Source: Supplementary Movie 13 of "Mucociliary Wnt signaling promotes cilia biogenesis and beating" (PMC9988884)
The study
The authors use Xenopus tropicalis embryos, whose skin carries multiciliated cells, to ask whether motile cilia respond to Wnt signals. Beating skin cilia can make an embryo glide over an agarose surface, so gliding distance is used as a read-out of ciliary function.

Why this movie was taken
It is one of a set of three tracking movies (control buffer, WNT3A, WNT3A + DKK1). Here wild-type embryos, about stage 28, were treated for 2 h with recombinant WNT3A, a Wnt ligand, together with DKK1, a Wnt antagonist (label at top left). Ten embryos per condition were anaesthetised with tricaine, to leave ciliary movement only, and placed on a 1% agarose gel. Single greyscale view of whole embryos; no fluorescent marker. Coloured dots and lines are manual tracks, one per embryo, added in FIJI; colours only tell tracks apart and some are reused. 20 images, one per second; no scale bar.

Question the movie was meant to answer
How far and along what paths do embryos given both WNT3A and DKK1 move in 20 s, for comparison with the other two treatments?

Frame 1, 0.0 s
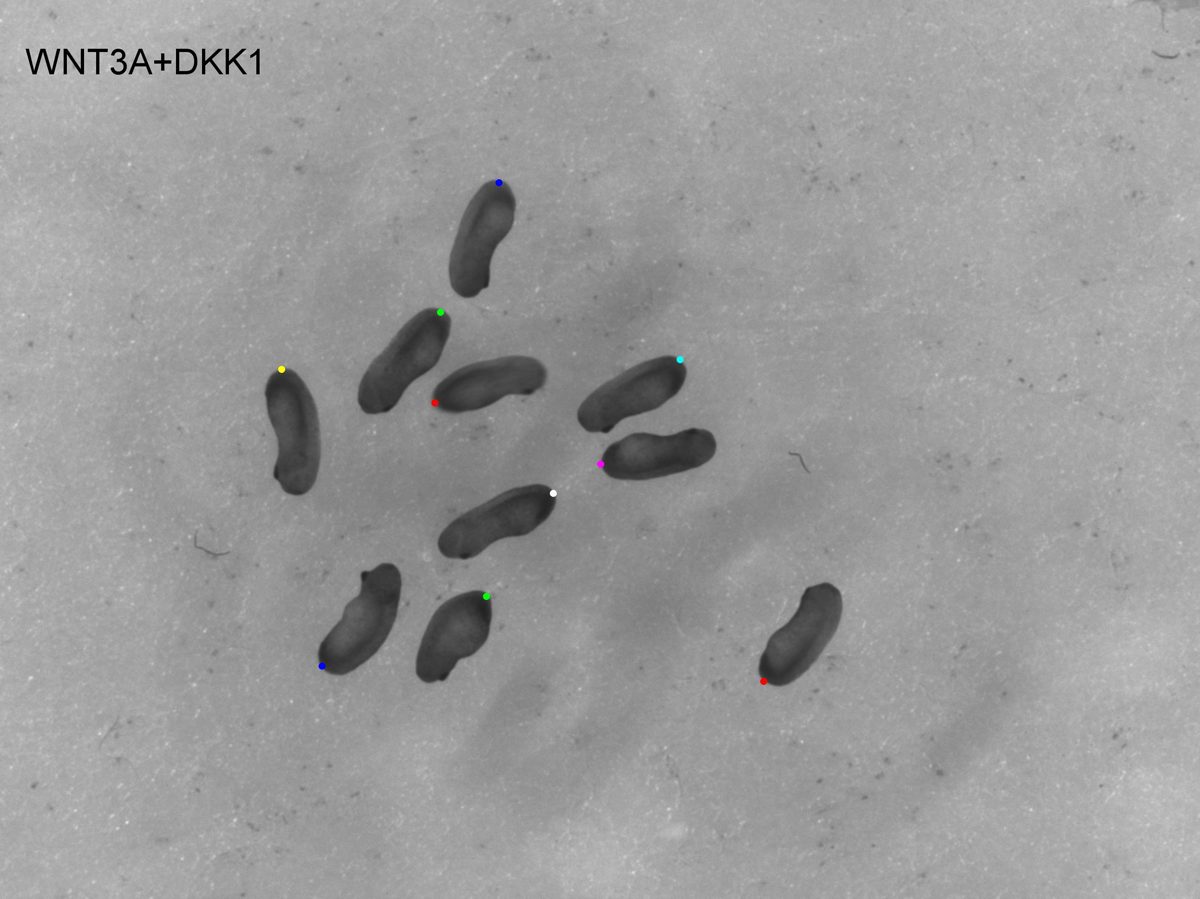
These are tailbud-stage *Xenopus tropicalis* embryos, whose epidermis is studded with multiciliated cells among mucus-secreting and other non-ciliated cells. In *Xenopus* skin generally, each multiciliated cell carries many motile cilia, powered by axonemal dynein and aligned by planar polarity. Their shared beat drives fluid mainly tailward, so an embryo on a smooth surface is pushed headfirst. Tricaine silences nerve-driven muscle twitching, leaving cilia as the motor. Gliding distance therefore reports combined ciliary output rather than the beat of any one cell.

The experiment asks whether Wnt signalling adjusts that motor. WNT3A normally engages Frizzled and LRP5/6, and DKK1 blocks the LRP5/6 co-receptor. Giving both tests whether any WNT3A effect on gliding needs that receptor route.

All ten embryos are intact and gently curved, and most appear to lie on their sides. The small dark bump near the end away from the tracking dot is probably the cement gland under the head, so the dots probably mark the tail end. The embryos point in different directions, which is useful because passive drift should carry neighbours the same way, while ciliary thrust should follow each body axis. The tracks are still single points, and individual cilia are not resolved, so this frame says nothing yet about beating or speed.

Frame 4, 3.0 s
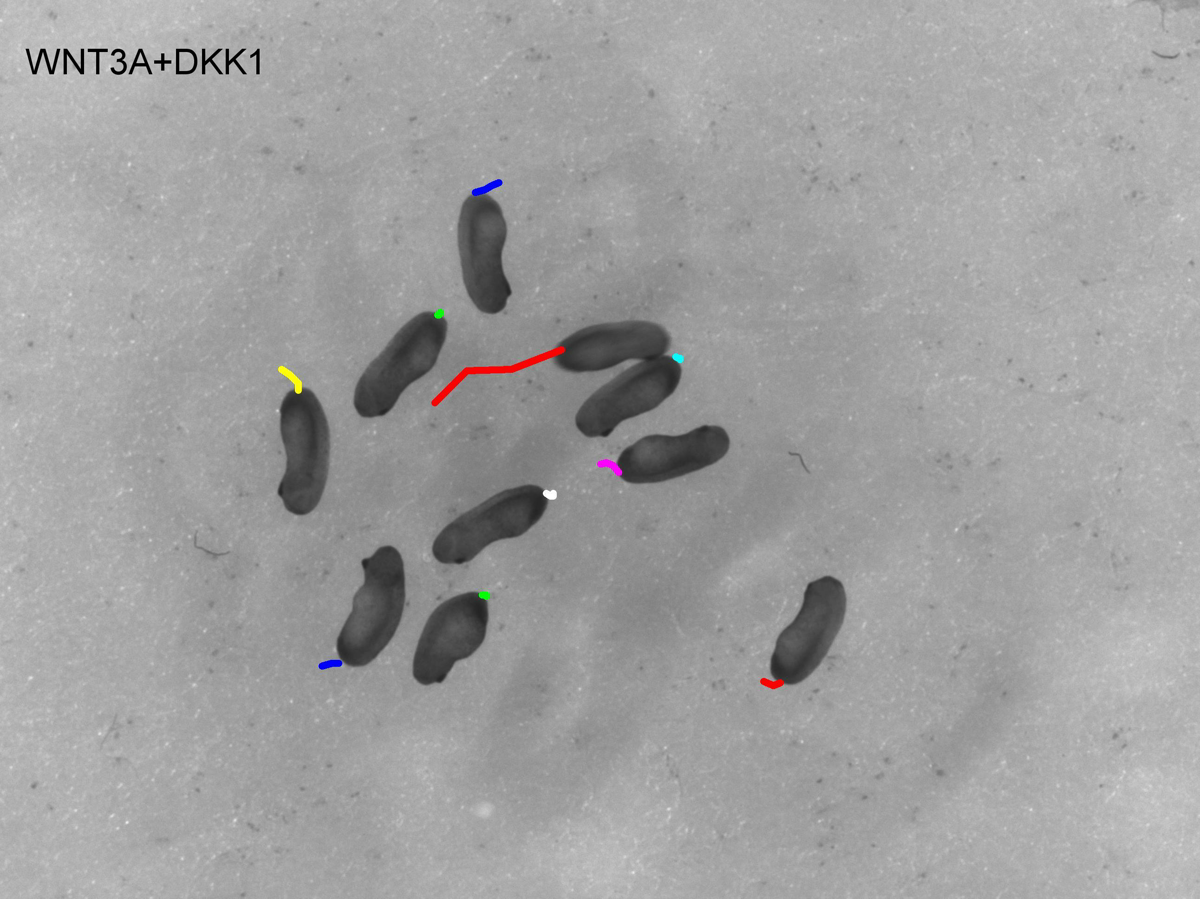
The embryos are gliding under what is most likely ciliary power, but with very unequal results. Each one that moves clearly advances along its own axis, away from its dot and toward the probable cement gland. The water itself is not still, since a loose speck beside the group drifts as fast as any embryo, but neighbours travel in different directions, which argues against a shared current as the main motor and supports the dots marking tails. No embryo visibly flexes between frames, so muscle is an unlikely motor.

One central embryo covers slightly more than a body length in 3 s. It first turns about 14° toward its cement gland, reaches a neighbour by 2 s and is then deflected back about 11° as it slides along that neighbour's flank, while the neighbour hardly shifts. Contact between siblings can thus override an embryo's own heading. Four others advance roughly a tenth to a fifth of a body length, the uppermost by slightly more than a fifth, while the remaining four barely move; all of these are tail distances. The fast embryo looks softer in outline even before it moves, perhaps because it rides higher on a water film with less drag. Speed may thus reflect surface contact as well as ciliary beating. The uppermost embryo pivots about 26° toward its cement gland side, more than it advances, probably because thrust or drag differs across its body. DKK1's effect cannot be judged without the other treatments.

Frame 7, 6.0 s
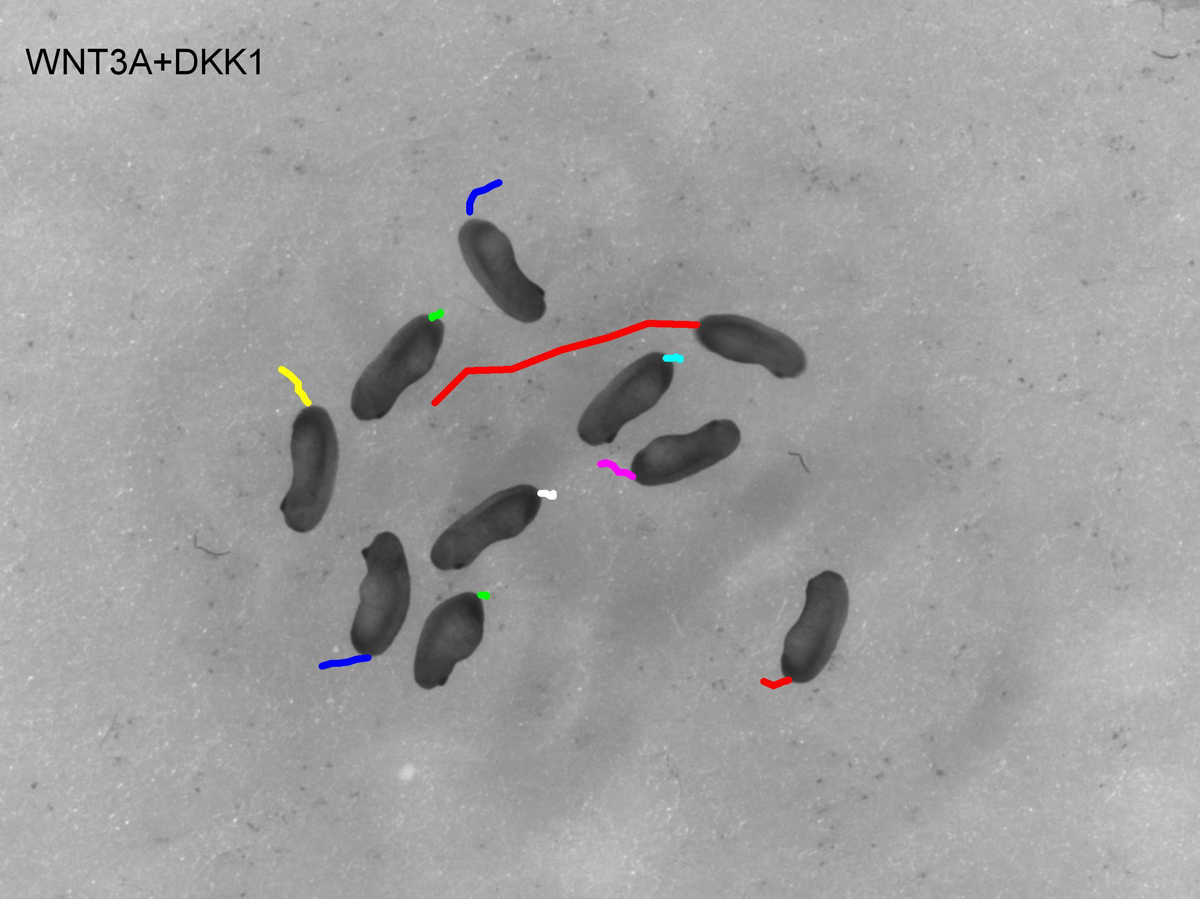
Ciliary thrust is now steering the embryos as well as pushing them. The fast embryo slides clear of its neighbour by 5 s and covers about another one and a quarter body lengths. Its pace rises only slightly, as expected of continuously beating cilia rather than bursts of muscle activity. Its outline sharpens without slowing, which weakens my idea that it rides higher off the gel.

Its path now bends toward its concave side: the axis turns about 32° over the interval, against almost no net turn while it was running into its neighbour, so contact had probably held it straight. The uppermost embryo turns by a similar angle and most slower gliders by 5–10°, each toward the cement gland, their ventral side. This shared turn extends my earlier explanation: each embryo lies on its flank, so the curved body, or unequal thrust or drag between dorsal and ventral sides, probably sets the turn. Because tail tracks include this pivoting, they do not purely measure forward travel.

Most others advance only about a tenth to a quarter of a body length at the tail, and three barely move. Such spread under one treatment leaves DKK1's effect unresolved without the paired movies.

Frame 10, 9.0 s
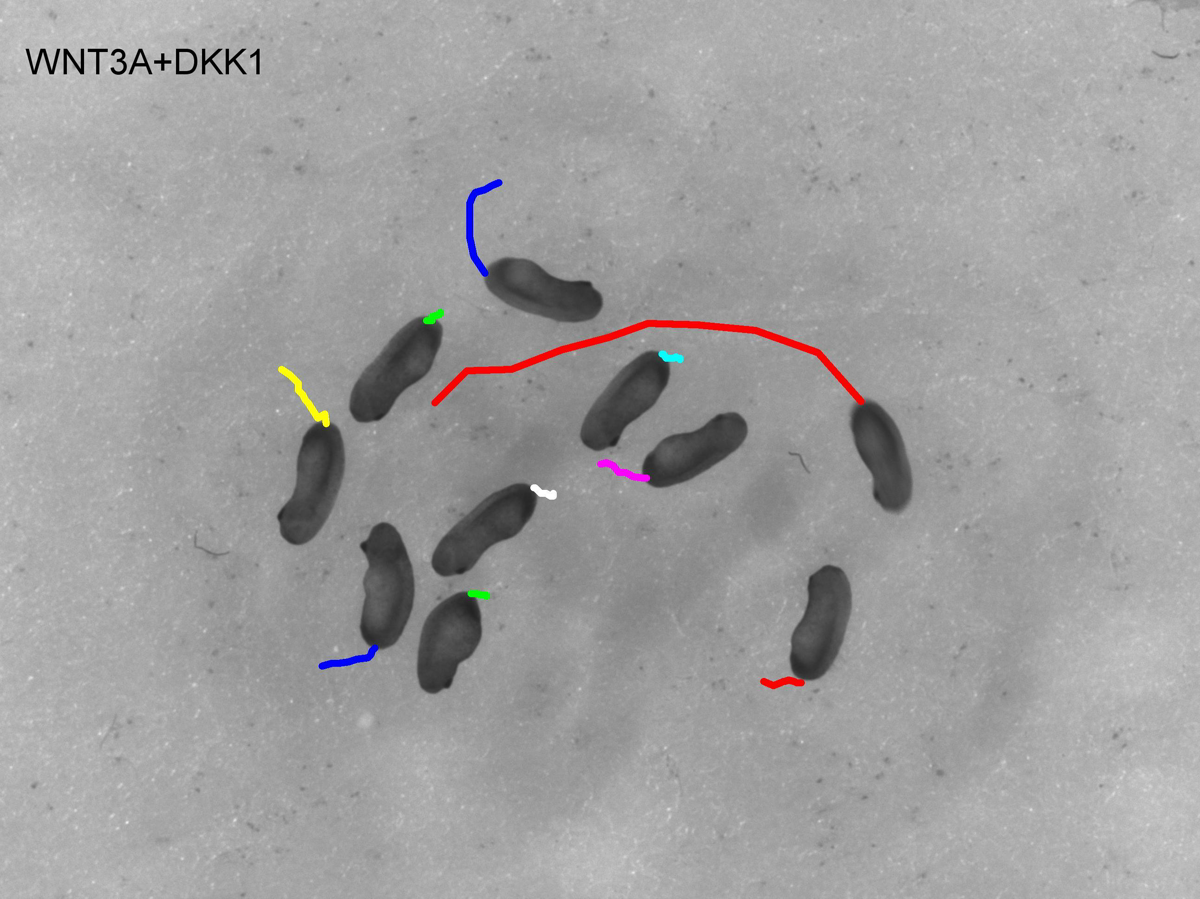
Cilia keep driving the embryos, and turning now shapes their paths strongly. The fast embryo advances about one and a half body lengths while swinging roughly 50° toward its ventral side. Its tail track lengthens faster than before, slightly because the tail sweeps the outside of the turn, but mostly because the whole body is moving faster. Clear agarose ahead may reduce drag; a stronger ciliary beat is possible but cannot be seen here.

The uppermost embryo speeds up too, moving nearly half a body length and turning about 35°, also toward its cement gland. The two rotate in opposite senses on the gel, probably because they lie on opposite flanks. This supports steering fixed to body anatomy over a swirl in the water. Both keep their curvature, so muscle bending still looks unlikely.

The other eight creep or pivot, from almost nothing to nearly a fifth of a body length at the tail. In the slowest, thrust probably barely overcomes surface friction, so short tracks need not mean stopped cilia.

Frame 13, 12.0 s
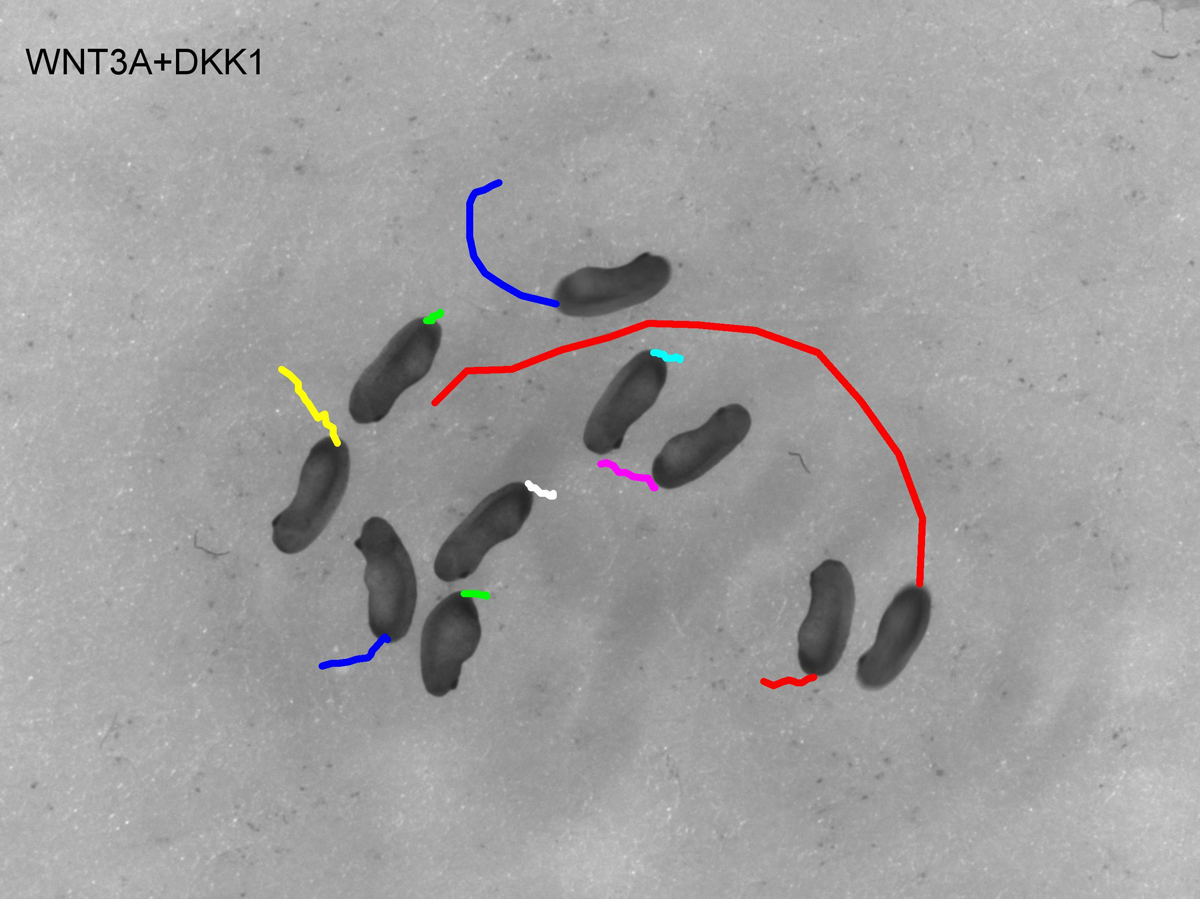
Continuous ciliary thrust is holding the fast embryo in a steady circling glide. Its tail covers about half a body length or slightly more every second, roughly one and two-thirds lengths over the interval, while its axis again swings nearly 50° ventrally. The acceleration I noted has levelled off. At this body size, water drag would probably stop a coasting embryo within about a second, so its cilia must still be supplying power. The constant turn rate fits a fixed asymmetry in body shape, thrust or drag.

The fast embryo ends beside a neighbour pointing nearly the opposite way, yet that neighbour only pivots and shifts by about a tenth of a body length. A shared current therefore remains an unlikely explanation.

The uppermost embryo moves nearly two-thirds of a body length, quickest in the last second, and turns about 35° ventrally. Its forward speed rises while its turn rate stays the same, so forward motion and turning need not scale together. Probably its grip on the agarose is easing. The other embryos still mostly creep or pivot, so the spread in total distance keeps widening.

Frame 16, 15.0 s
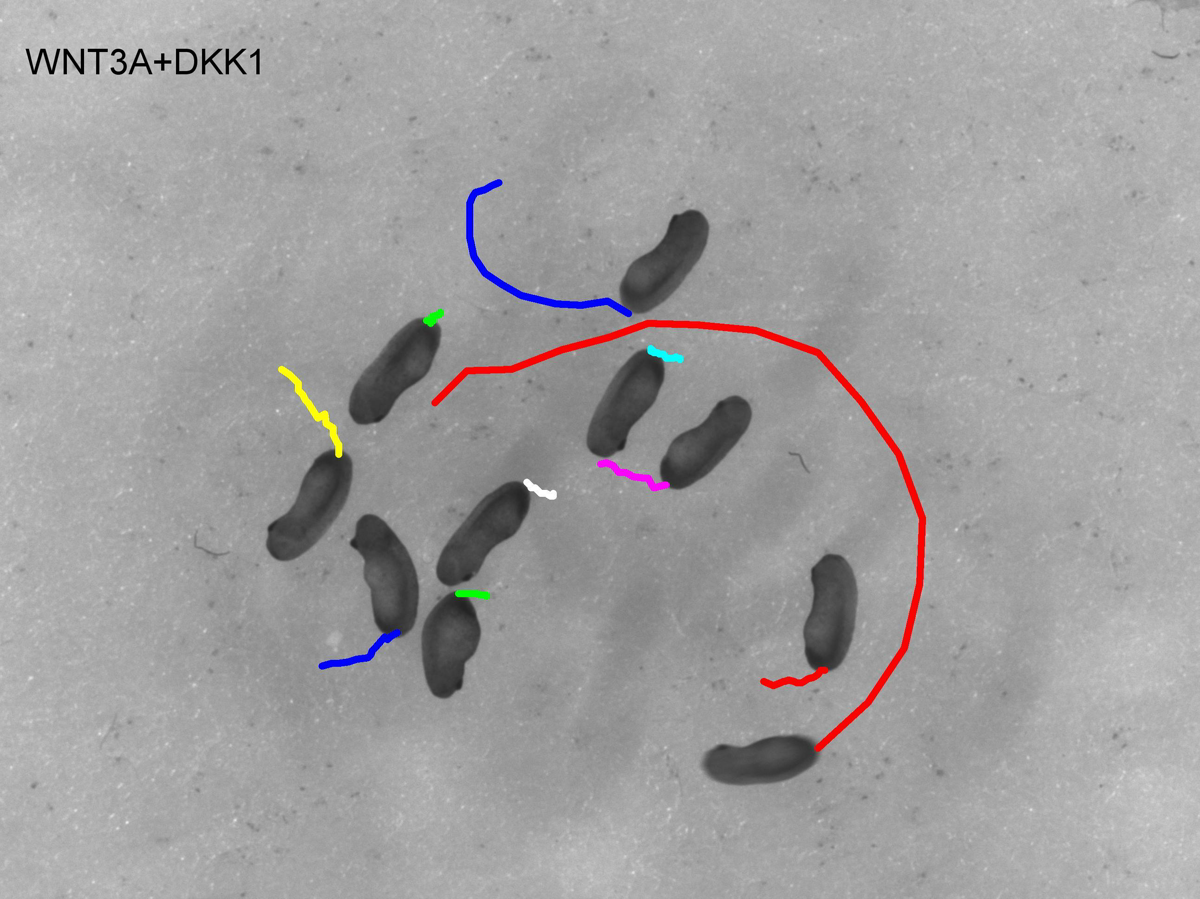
Ciliary thrust in the fast embryo remains steady: its tail advances slightly more than half a body length each second, and its axis turns another 50° or so ventrally. It passes close behind its neighbour's tail without obvious slowing, while that neighbour shifts only about a tenth of a body length. The fast embryo now heads roughly opposite to its direction at 6 s. Its path totals about seven and a half body lengths but its net displacement only about four and a half, so path length better reflects ciliary work.

The uppermost embryo loses forward speed. It advances about half a body length and turns roughly 35° ventrally, but in the last second its forward step halves while it turns about 17°, its quickest yet. Head and tail then swing in opposite directions, each by slightly more than a tenth of a body length, so the embryo is pivoting near mid-body rather than being held at one end. This weakens my suggestion that its grip was easing. Probably net forward thrust fell or friction under the body rose while torque remained; a local drop in ciliary force could look the same.

The others shift by about a tenth of a body length or less.

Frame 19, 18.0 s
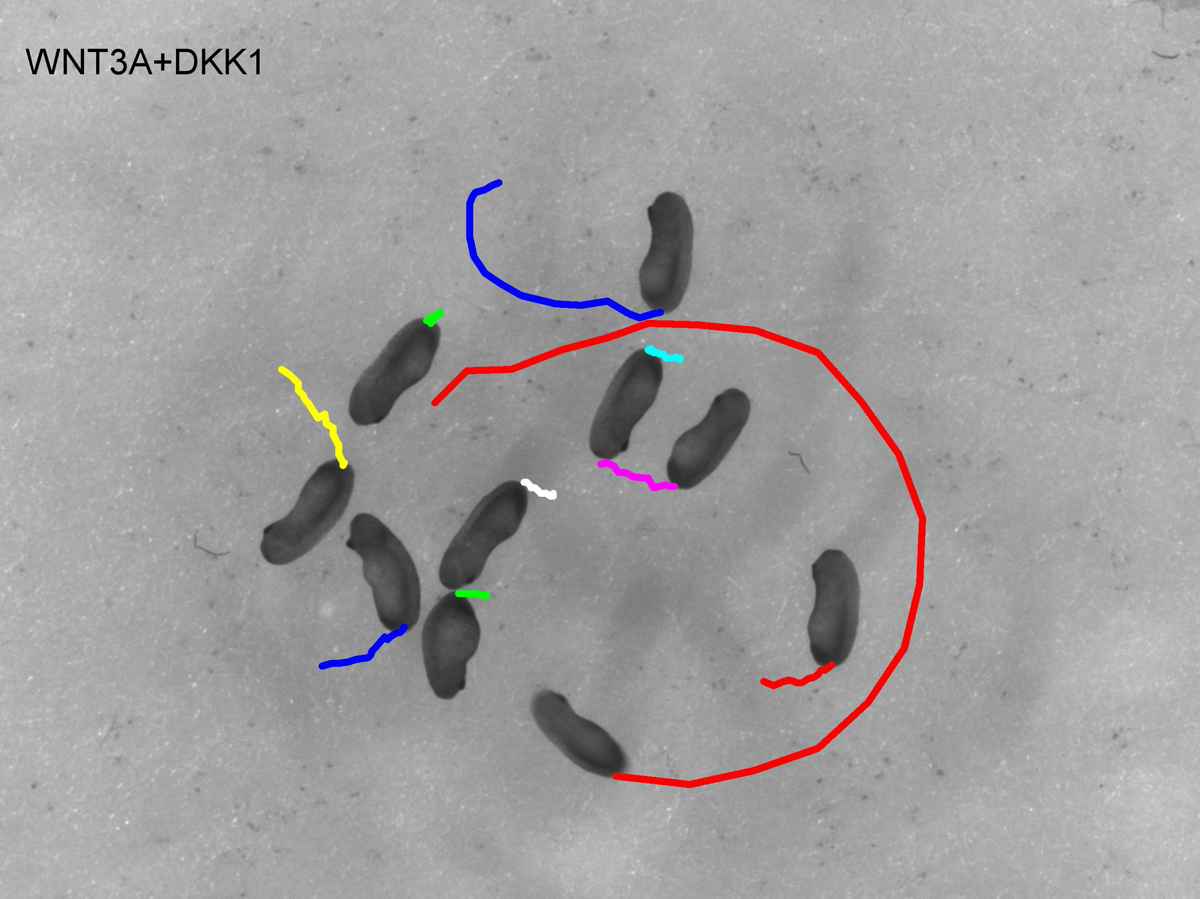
Ciliary thrust still carries the fast embryo at slightly more than half a body length per second, and its axis turns nearly another 50° ventrally. Speed and turning have barely changed since about 9 s, now in several orientations and places on the gel, so the steering bias probably belongs to the embryo rather than to the agarose. Its path has grown to roughly nine body lengths while its net displacement has shrunk to about three and a half, as it curves back toward the group.

The uppermost embryo has almost stopped gliding, its body advancing less than a tenth of a length, but it keeps rotating, about 35° ventrally. That is the same turn as in earlier intervals when it was travelling, so the loss is of forward motion alone. Head and tail continue to swing in opposite directions around mid-body, with no neighbour touching it. Probably its cilia still supply torque from unequal thrust or drag across the body, while little net forward force remains.

The other embryos creep or pivot by about a tenth of a body length at most, and four hardly shift.

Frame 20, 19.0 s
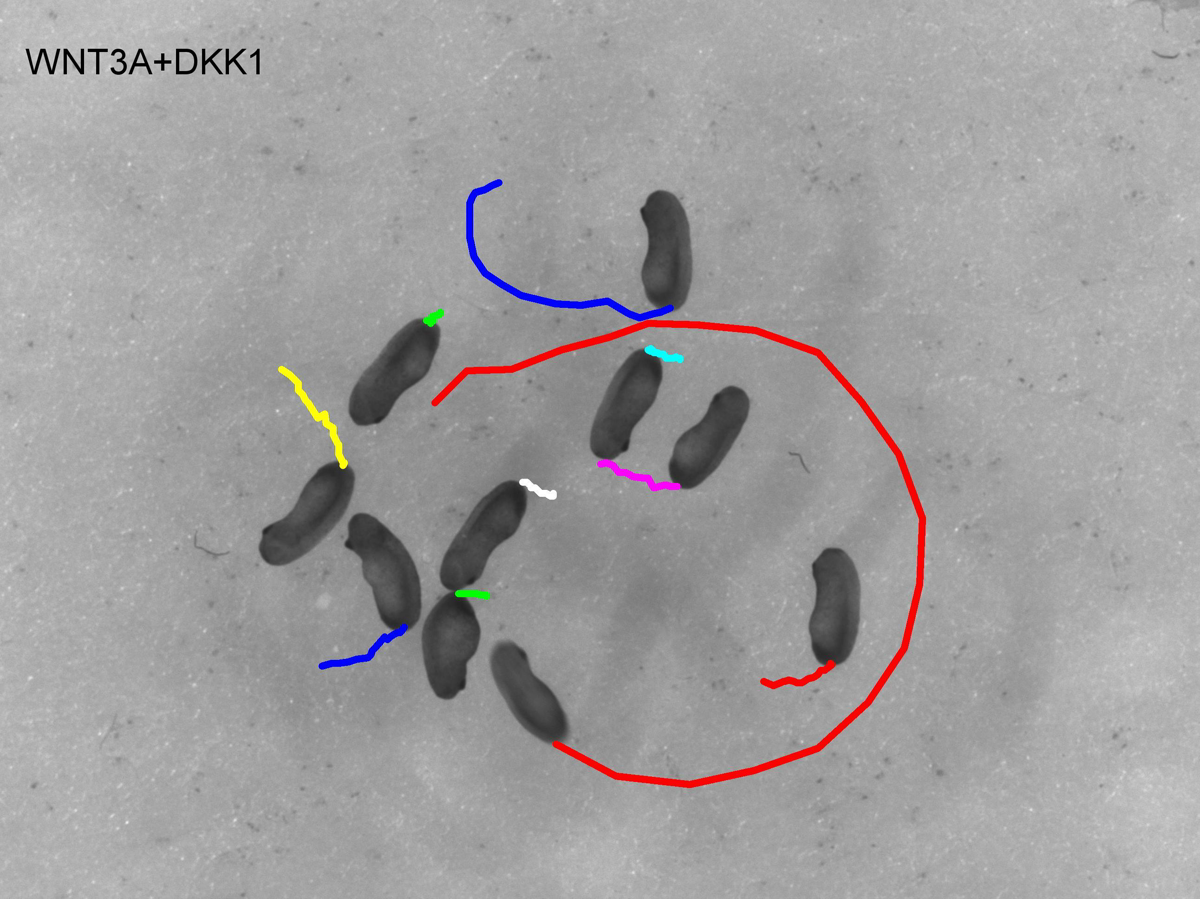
Ciliary thrust is still driving the fast embryo at the end of the recording. Its tail advances slightly more than half a body length in this second and its axis turns about another 16° ventrally, the same pace as before, so it shows no sign of fatigue or of tricaine slowing its cilia. Its full path is a little over nine and a half body lengths, but it ends only about three from its start.

The uppermost embryo keeps pivoting ventrally, by nearly 10°, with head and tail again moving in opposite directions, so torque probably persists without much net thrust. Its tail path totals about two and a half body lengths. The other eight hardly move, finishing with roughly a tenth to one body length each; most of them have slowed steadily since the start, unlike the fast embryo.

One embryo thus supplies more than half of the group's travel, and a mean would largely reflect it. Sustained gliding without visible flexing makes it very likely that cilia can propel an embryo after both proteins, but whether DKK1 blocked a WNT3A effect requires the paired movies.

